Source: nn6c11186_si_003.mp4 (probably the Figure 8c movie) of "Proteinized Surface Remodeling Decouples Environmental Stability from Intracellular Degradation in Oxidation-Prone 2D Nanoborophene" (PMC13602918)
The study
The authors coat borophene (BPH, atomically thin boron sheets) with human serum albumin to make PBPH, and compare how BPH and PBPH behave outside and inside cultured human A549 lung cancer cells.

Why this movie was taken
To follow PBPH with live, unfixed A549 cells without labels. Imaging is holotomography (Tomocube HT-X1, about 450 nm LED, 40x objective). Grey level reports refractive index, presumably brighter for higher; there is no fluorescent marker. Both the material and the cells' own lipid droplets can have high refractive index, so brightness alone does not tell them apart. Single panel, labelled XY; the focal plane may change during the movie. The printed clock runs from 06:04:00 (time point 183 of 361) to 12:00:00 (361 of 361), about 2 min per time point. Scale bar 5 µm.

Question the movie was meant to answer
What happens over time to the material and the cells, and where is the material relative to the cells at different depths?

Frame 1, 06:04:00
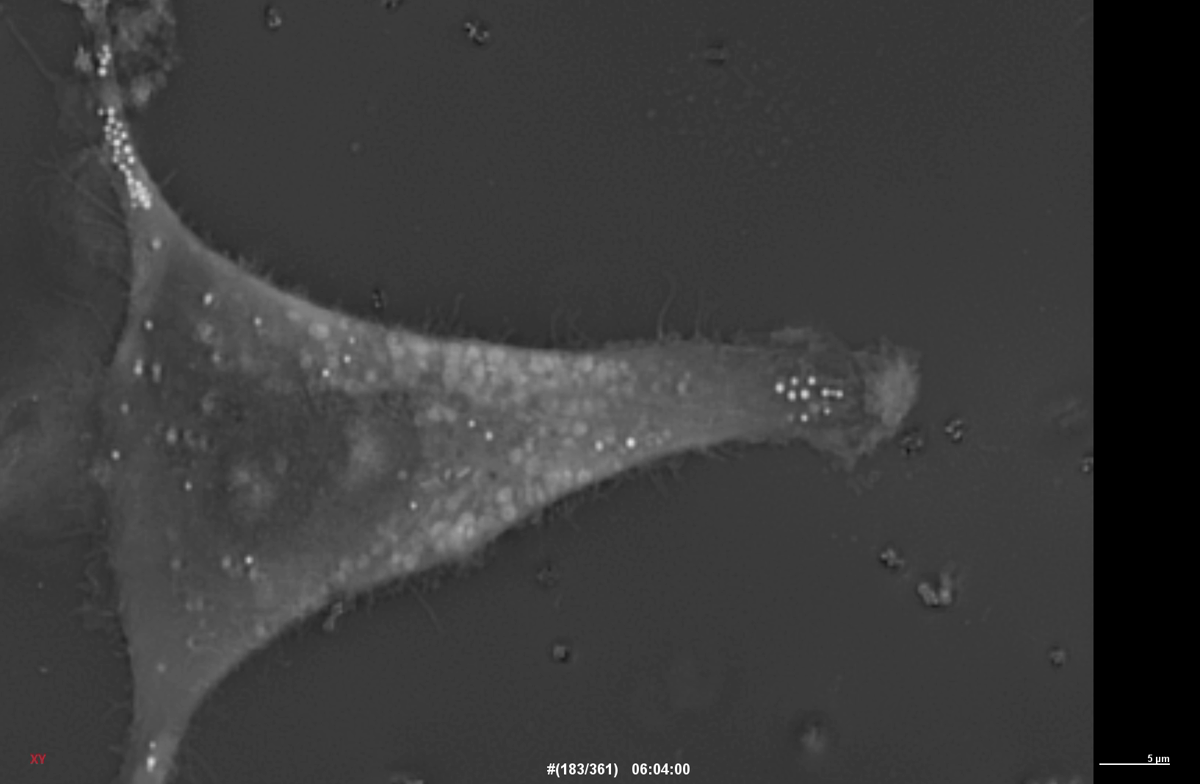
This A549 cell, a human lung adenocarcinoma cell of alveolar type II-like origin, is alive, well spread and polarised about six hours into the recording. Its three processes and smooth concave margins suggest actomyosin tension pulling between adhesions at the tips. One process ends in a ruffled, dense lamella, probably where actin is remodelling the edge, and fine filopodia or retraction fibres fringe the sides. The nucleus appears as a smooth, low-index region holding two diffuse denser bodies, most likely nucleoli. Beside it, the cytoplasm leading into the long process is packed with rounded, moderately dense organelles, which could be endosomes, lysosomes or lamellar body-like vesicles.

Much denser, round granules cluster in two processes and lie scattered through the cell body. Their uniform, compact form fits lipid droplets, but internalised PBPH could look similar. Irregular clumps on the bare substrate, some near the ruffled tip, are candidate PBPH aggregates.

The experiment asks whether the cell contacts, engulfs and transports this albumin-coated material, and whether it stays healthy. In other cells, endocytosed particles are carried by microtubule motors toward perinuclear lysosomes. One optical section cannot yet show uptake, and I see no blebbing or rounding that would suggest acute toxicity.

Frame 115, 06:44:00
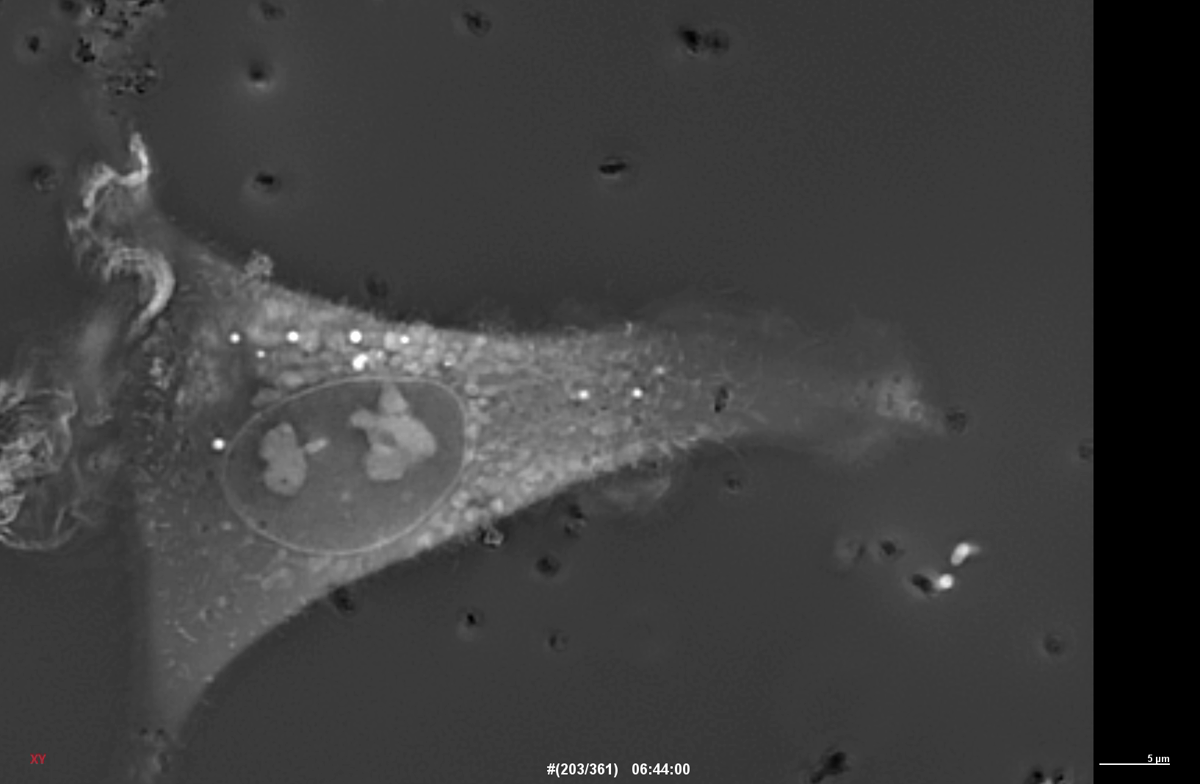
The A549 cell's ruffled tip captures a clump of the substrate material, probably PBPH, and draws it up the process. The lamella spreads against the clump by 06:08. The clump reappears behind the lamella's rim at 06:10, in a dark-edged hollow at 06:12, and by 06:20 as a rounded body about 8 µm farther in. That is roughly 0.6 µm/min, slower than the 1-5 µm/min of actin retrograde flow on HeLa protrusions (PMC2518865). By 06:44 it has travelled about 13 µm. Ruffle capture, as in macropinocytosis, then carriage by the actin cortex or motors would fit; this plane cannot show whether membrane closed around it or it rides on the upper surface.

Compact round granules in the same process also string out toward the cell body by 06:18, probably carried on microtubules. Their smooth, uniform form favours lipid droplets over PBPH.

The section dips at 06:20-06:24, then rises through an intact interphase nucleus with two lobed nucleoli. The fading of the thin processes and loss of many granules by 06:44 therefore cannot be read as retraction or clearance. Dense curved folds emerge beside the upper process as it rises; they could be dorsal ruffles or folded material outside the cell. I see no blebbing or nuclear condensation.

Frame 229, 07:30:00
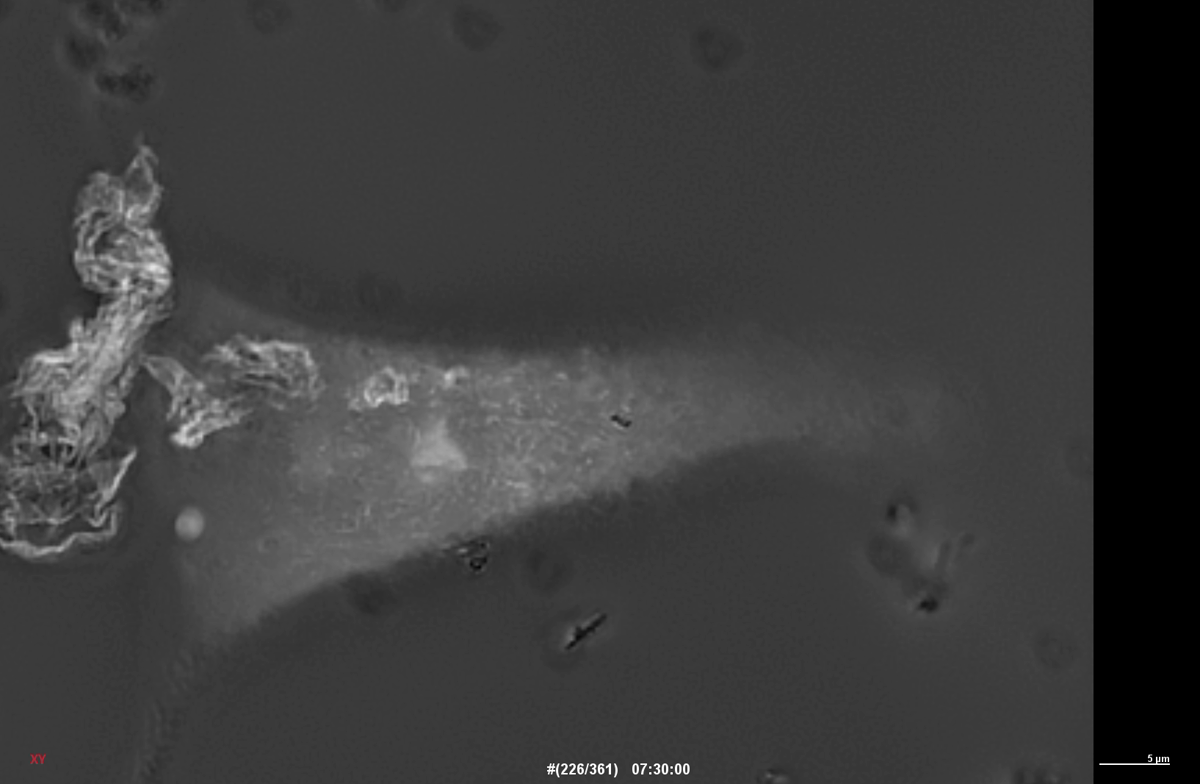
The interphase cell keeps its outline while the captured clump travels on and folded, high-index material appears over or close to its upper surface. The clump, now a dark speck, moves about another 6 µm along the process toward the nucleus. It darkened as the section rose, as the substrate clumps did, so its darkness does not show a truly low index. It stays sharp as the organelles blur, so it probably lies on or just under the upper membrane.

The section has climbed: the nuclear envelope blurs, one nucleolus fades to a remnant, and short curved ridges, probably microvilli or small membrane folds, emerge across the cell body. The vanished dense granules therefore probably lie below this plane.

The crumpled mass beside the cell keeps nearly the same folds from 06:50 to 07:22, whereas actin ruffles usually remodel within minutes. Aggregated PBPH sheets now seem likelier than dorsal ruffles, although persistent membrane folds or cell debris remain possible.

Similar patches occupy the cell's shoulder near the nucleus. They may be resting on the membrane, pressed into it or partly engulfed; their separation at 07:30 could be depth alone. A smooth, rounded body about 2 µm across appears at the margin, but this single view cannot distinguish a vesicle, a bleb or debris.

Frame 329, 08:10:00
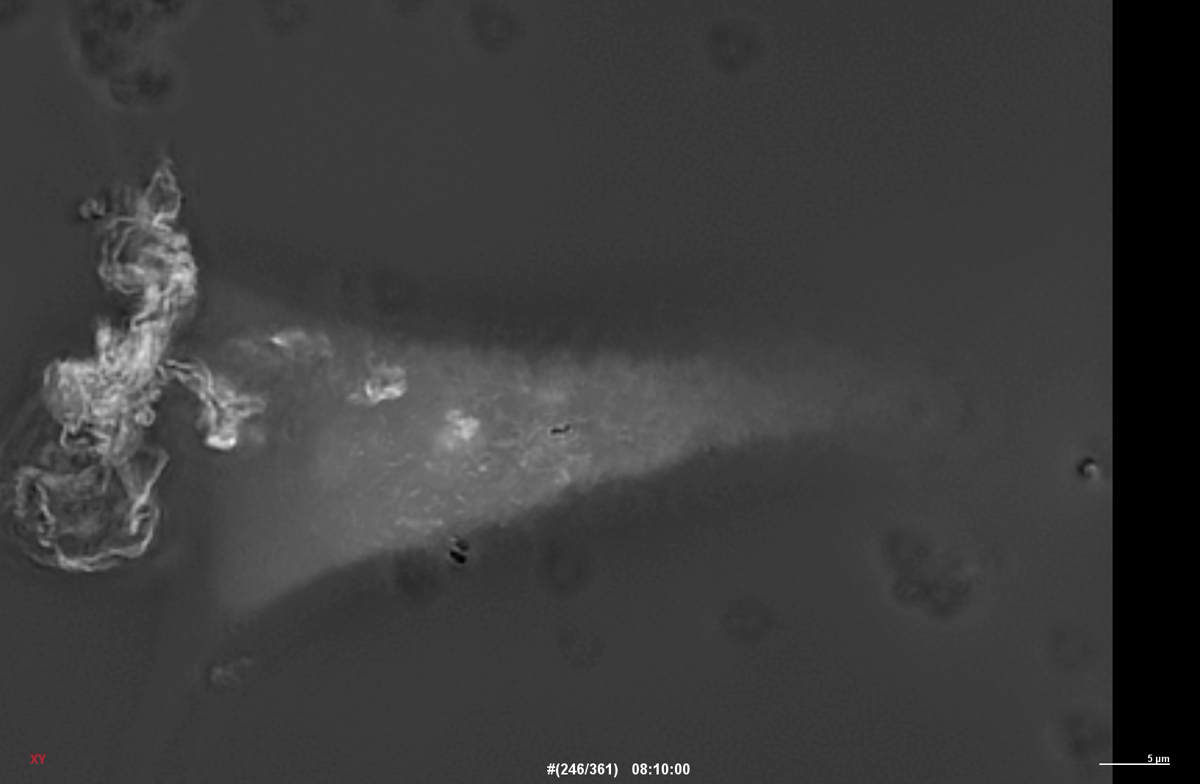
The cell's upper surface stays active and carries small attached items, while the folded material beside it remains passive. Short curved ridges appear in different arrangements within minutes, as expected of actin-supported microvilli or small membrane folds. The dark speck that came from the process tip, probably PBPH, advances about 4 µm more toward the nucleus. The large mass keeps its main creases for another 40 min, which strengthens the case for aggregated PBPH sheets, although its identity is still unproven.

On the cell's shoulder, the broad patch thins from 07:50 to a small remnant, while the compact patch nearer the nucleus persists with little movement. A third, small textured clump leaves their neighbourhood and glides about 4 µm until, by 08:04-08:10, it overlies the large nucleolus, whose blurred remnant still glows beneath it. Cortical actin flow probably carries the clump, although a tilted piece of material cut at a higher level could look similar. The apparent narrowing of the cell fits a higher section, so I infer neither engulfment nor retraction.

The rounded body was gone by 07:36, making drifting debris or a detached vesicle likelier than a stable bleb.

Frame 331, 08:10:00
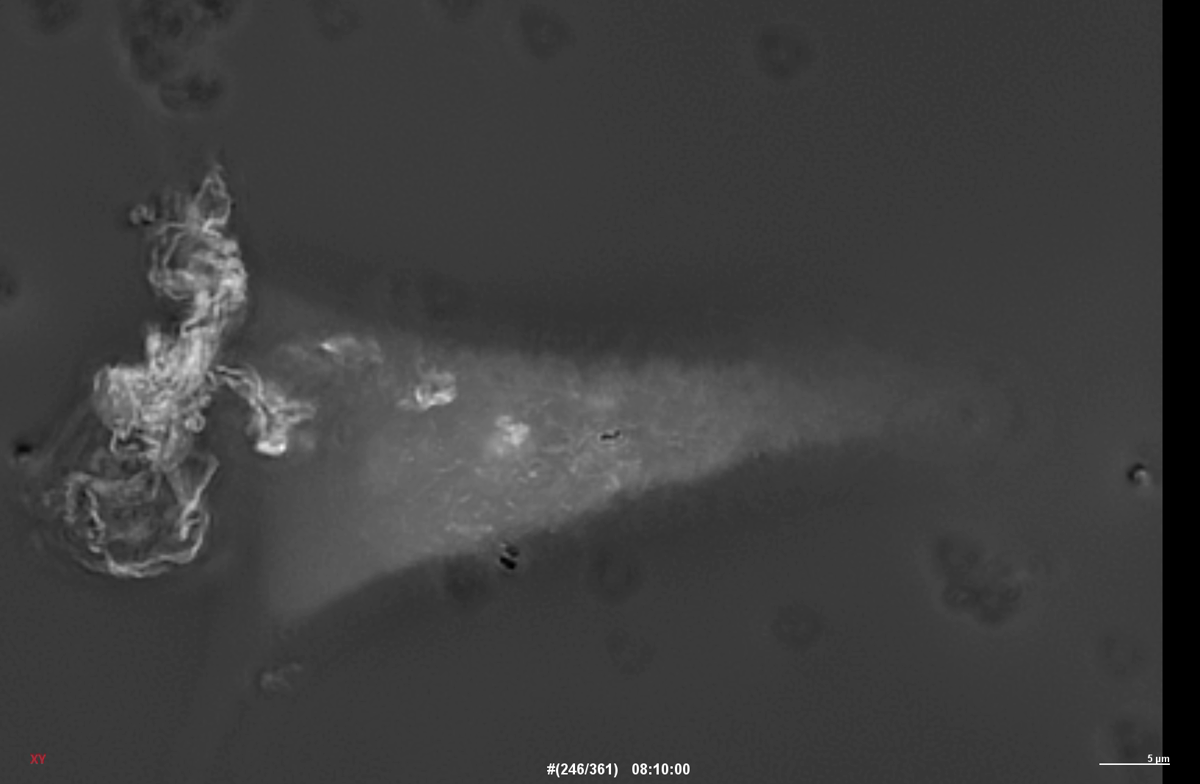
The system did not change over this interval: the clock stays at 08:10 and the view simply slides a few micrometres sideways, carrying cell, folded mass and debris together. This is neither cell migration nor transport of material. The surface ridges, the patches on the shoulder and the clump over the nuclear region keep the same form and spacing, so the optical section also appears unchanged.

The shifted view brings more of the mass's far side into the field. It is roughly 30 µm long, with thin, creased walls and a loop-like lower lobe, which fits clumped sheets, probably PBPH, better than a cell organelle. A branch reaches from it toward the A549 cell's shoulder, ending in a dense tip near the dim cell margin. That branch could bridge material and membrane, but contact in depth, adhesion and uptake remain unproven in this single plane.

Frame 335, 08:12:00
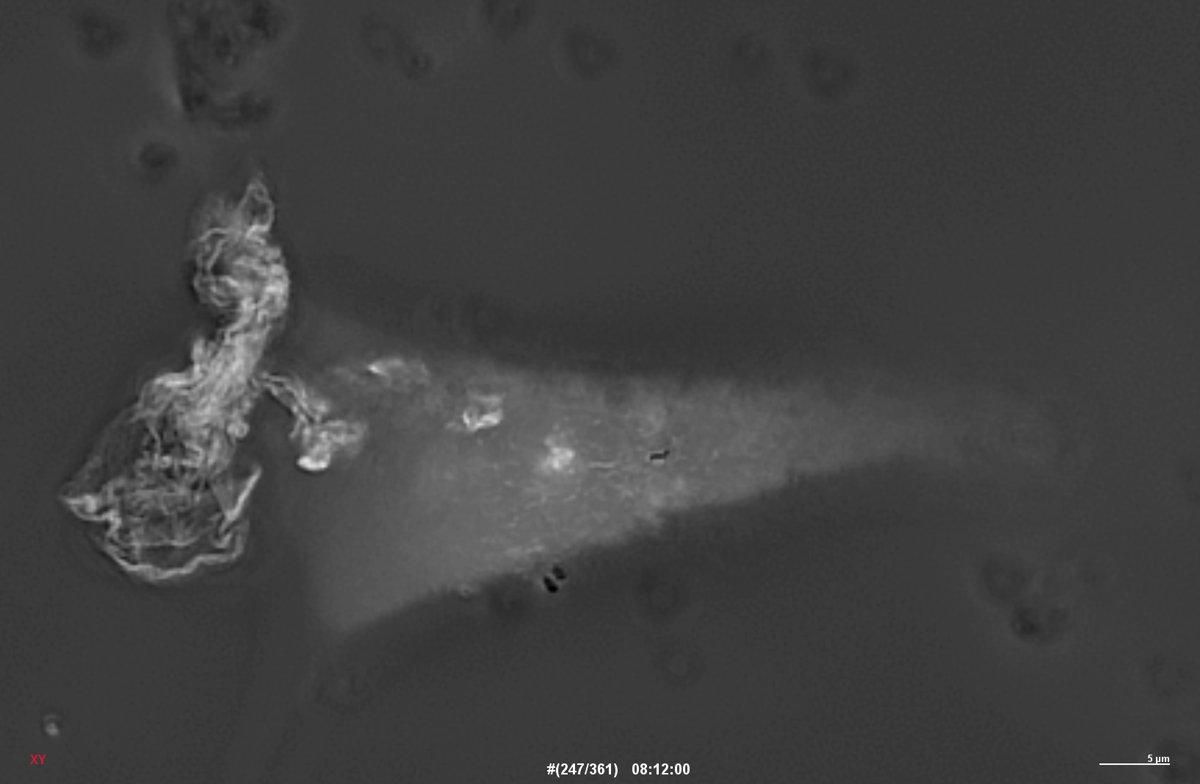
The folded mass rearranges at its far, free end, while the A549 cell holds its shape. Between 08:10 and 08:12 the compact lump above the lower lobe opens into a broader, net-like lobe with a pointed outer corner, yet the lobe's lower rim, the upper coil and the branch toward the cell's shoulder keep their form. Because those parts stay sharp, a simple change of section explains this poorly, although a tilt or local rise of the lobe could contribute. A loosely stacked, flexible aggregate, probably PBPH, may have unfolded or flopped over in moving medium; small out-of-focus particles around the cell also change position. My earlier picture of a nearly fixed mass therefore applies only to part of it.

The branch and shoulder patches look more stable, perhaps because they are held at the cell surface, but adhesion is not shown. Above the nucleus the clump persists while fine surface ridges rearrange, including a short straight one beside it, as microvilli or membrane folds would. I see neither engulfment nor blebbing.

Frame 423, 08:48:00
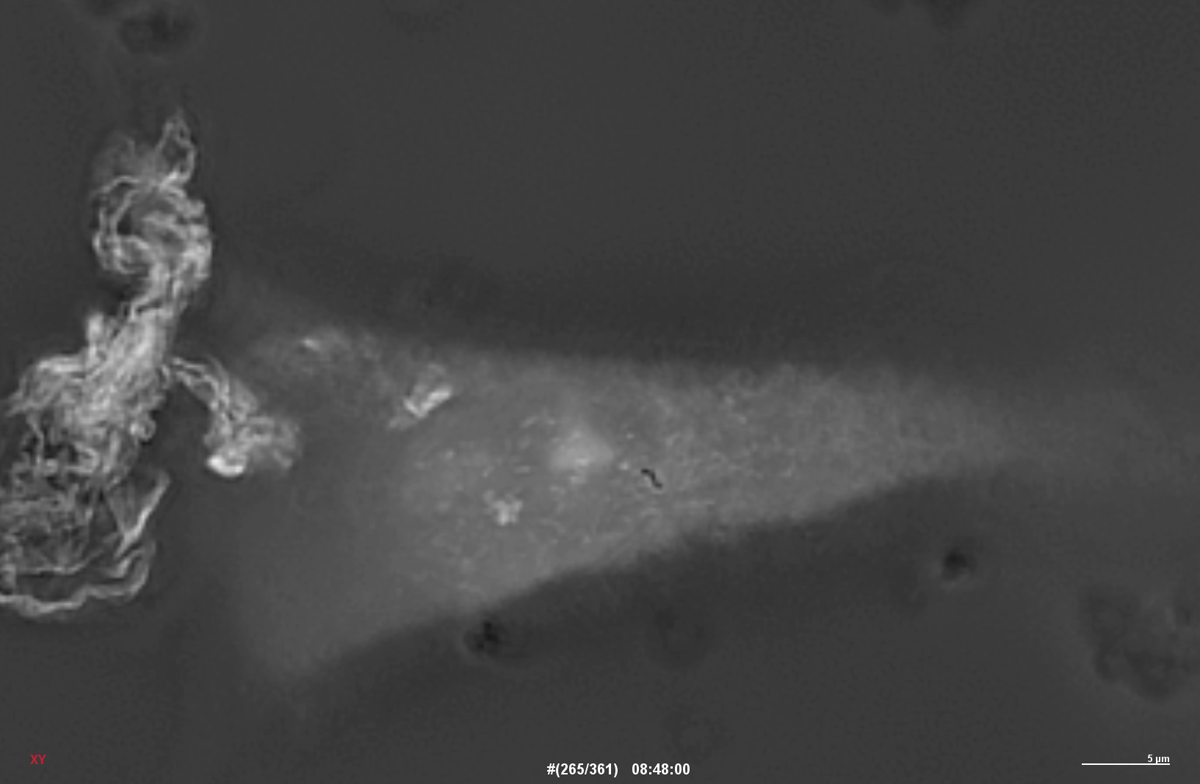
A small clump on the A549 cell's upper surface slides off the area above the large nucleolus while the folded mass keeps flexing. The broad haze that remains by 08:30 lies where that nucleolus was last in focus, so it is probably the nucleolus blurred below this plane, and the smaller textured body beside it is the surface clump. Their separation grows from 2-3 µm at 08:26 to 5-6 µm by 08:48. Cortical actin flow probably carries the clump, though the nucleolus also seems to shift away from the mass, which would add to the separation. Short ridges and dots, probably microvilli, keep rearranging between them, so the surface remains active.

The mass's far lobe narrows into a loop by 08:24, broadens by 08:30, narrows again by 08:36 and then reopens. This reversal suggests a flexible aggregate, probably PBPH, flopping in the medium, and corrects my hint of a one-time unfolding. A loose creased sheet about 10 µm long drifts past at 08:26, so similar material does float free here. The branch and its dense tip barely shift, consistent with tethering. The outer shoulder patch fades, while the inner one reshapes but stays put; depth or local movement could explain the fading. I see no engulfment or blebbing.

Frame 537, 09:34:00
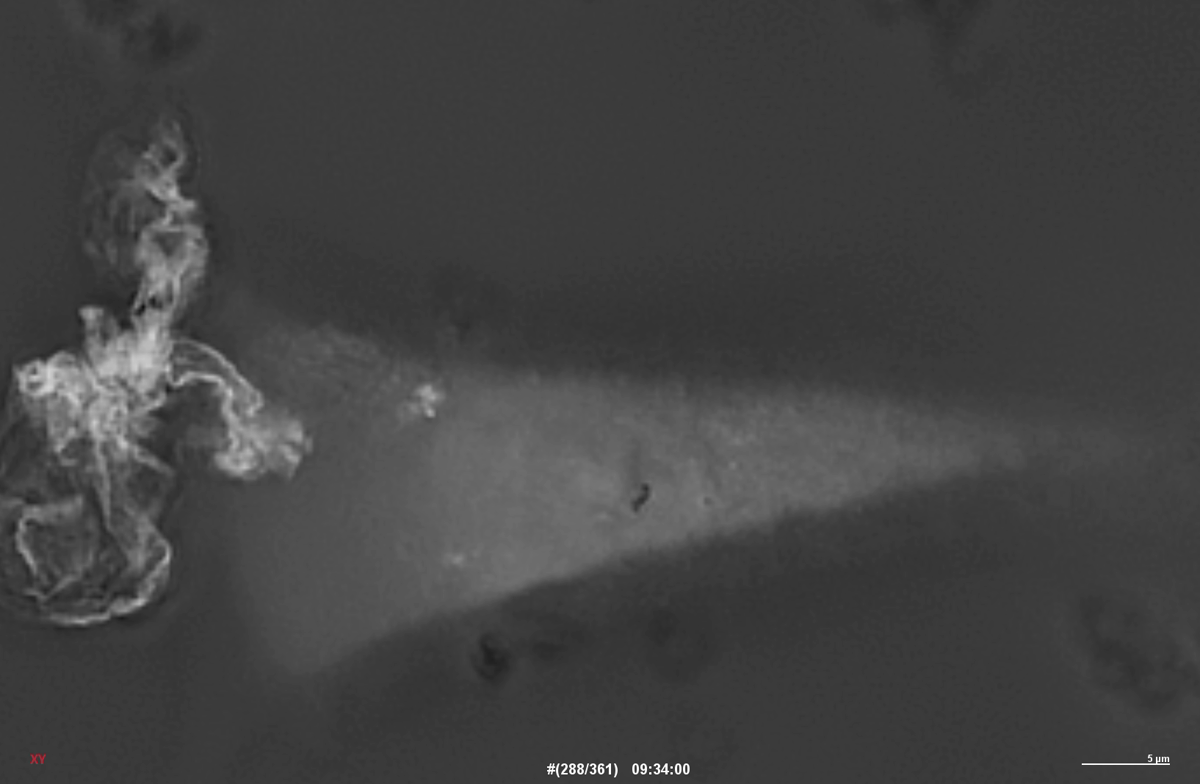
The A549 cell keeps its outline while the view moves to a higher slice of its surface. Until 09:12 its microvillus-like ridges stay active, and the surface clump moves farther from the blurred nucleolus, as if carried on a moving cortex. Between 09:12 and 09:18 the ridges, the nucleolar haze and the outer shoulder patch all fade together, most likely because the section has risen, so this is not clearance or uptake. The clump stays traceable as a small remnant and nears the cell margin: it lies about 9 µm from the nucleolar haze by 09:34, against 5-6 µm at 08:48, though a slope in the surface could exaggerate that.

The outer patch had sharpened again before this, so its earlier fading was not lasting loss. The inner patch survives the step as a small lobed clump, so some of it probably stands above the membrane rather than being fully engulfed.

The folded mass, probably PBPH, stays dense at this level but shows thinner walls and open loops by 09:26. It evidently extends upward beside the cell; depth and flexing both could reshape it. Its branch still reaches toward the shoulder, but engulfment remains unproven, and I see no blebbing.

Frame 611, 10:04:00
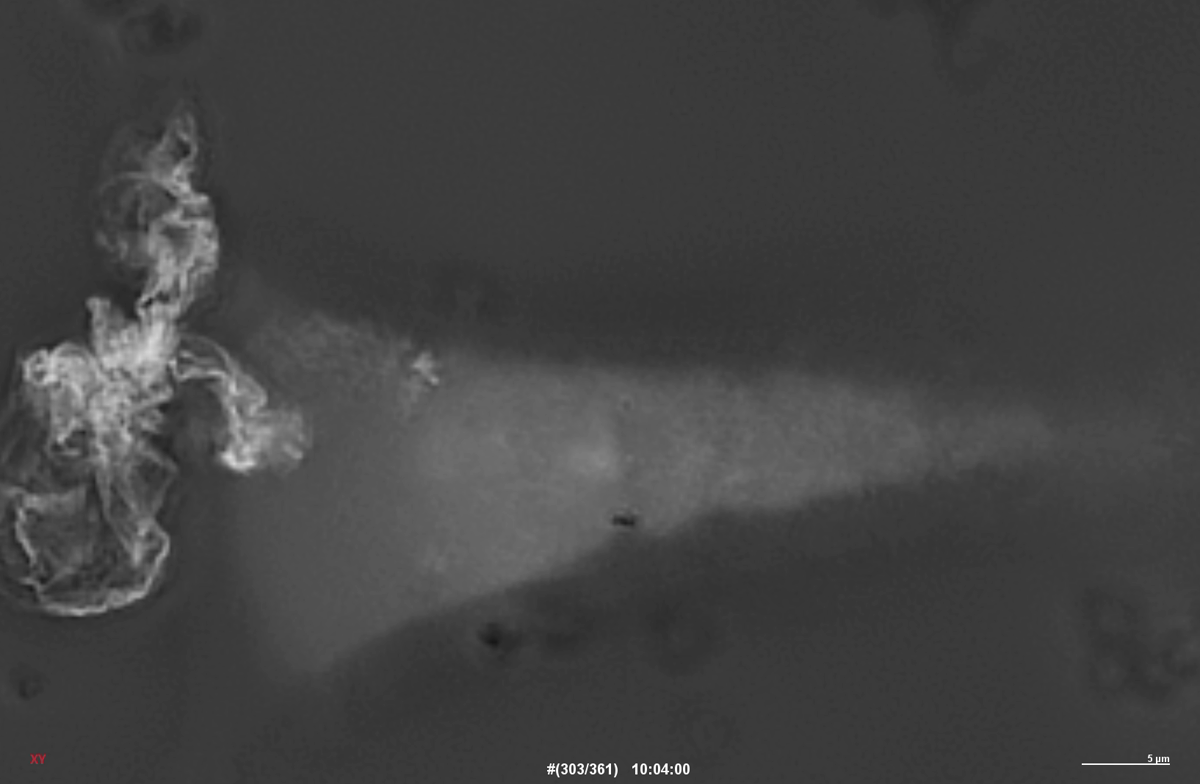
The A549 cell stays spread while small items on its surface drift outward. The inner shoulder patch creeps 1-2 µm toward its nearest margin relative to the folded mass. The dark speck that came from the process tip, probably PBPH, moves a similar distance toward the opposite edge, and the textured surface clump moves about 2 µm toward the mass along that same side. Different directions argue against simple field drift; cortical actin flow could carry all three, though changing surface slope could mimic this. The lower contour also becomes stepped and the long process blunter in this slice, suggesting gentle membrane reshaping or a small depth change.

The mass, probably PBPH, crumples abruptly at its far lobe by 09:56-09:58, filling with tangled folds, then regains nearly its earlier open loop by 10:02-10:04. That fast, reversible flop fits passive sheets hinged at a held region rather than cellular remodelling. The branch keeps its reach through it, again suggesting tethering, and its brighter tip may be local compaction or tilt. Small particles appear and vanish around the cell without visibly being captured. I see no engulfment or blebbing.

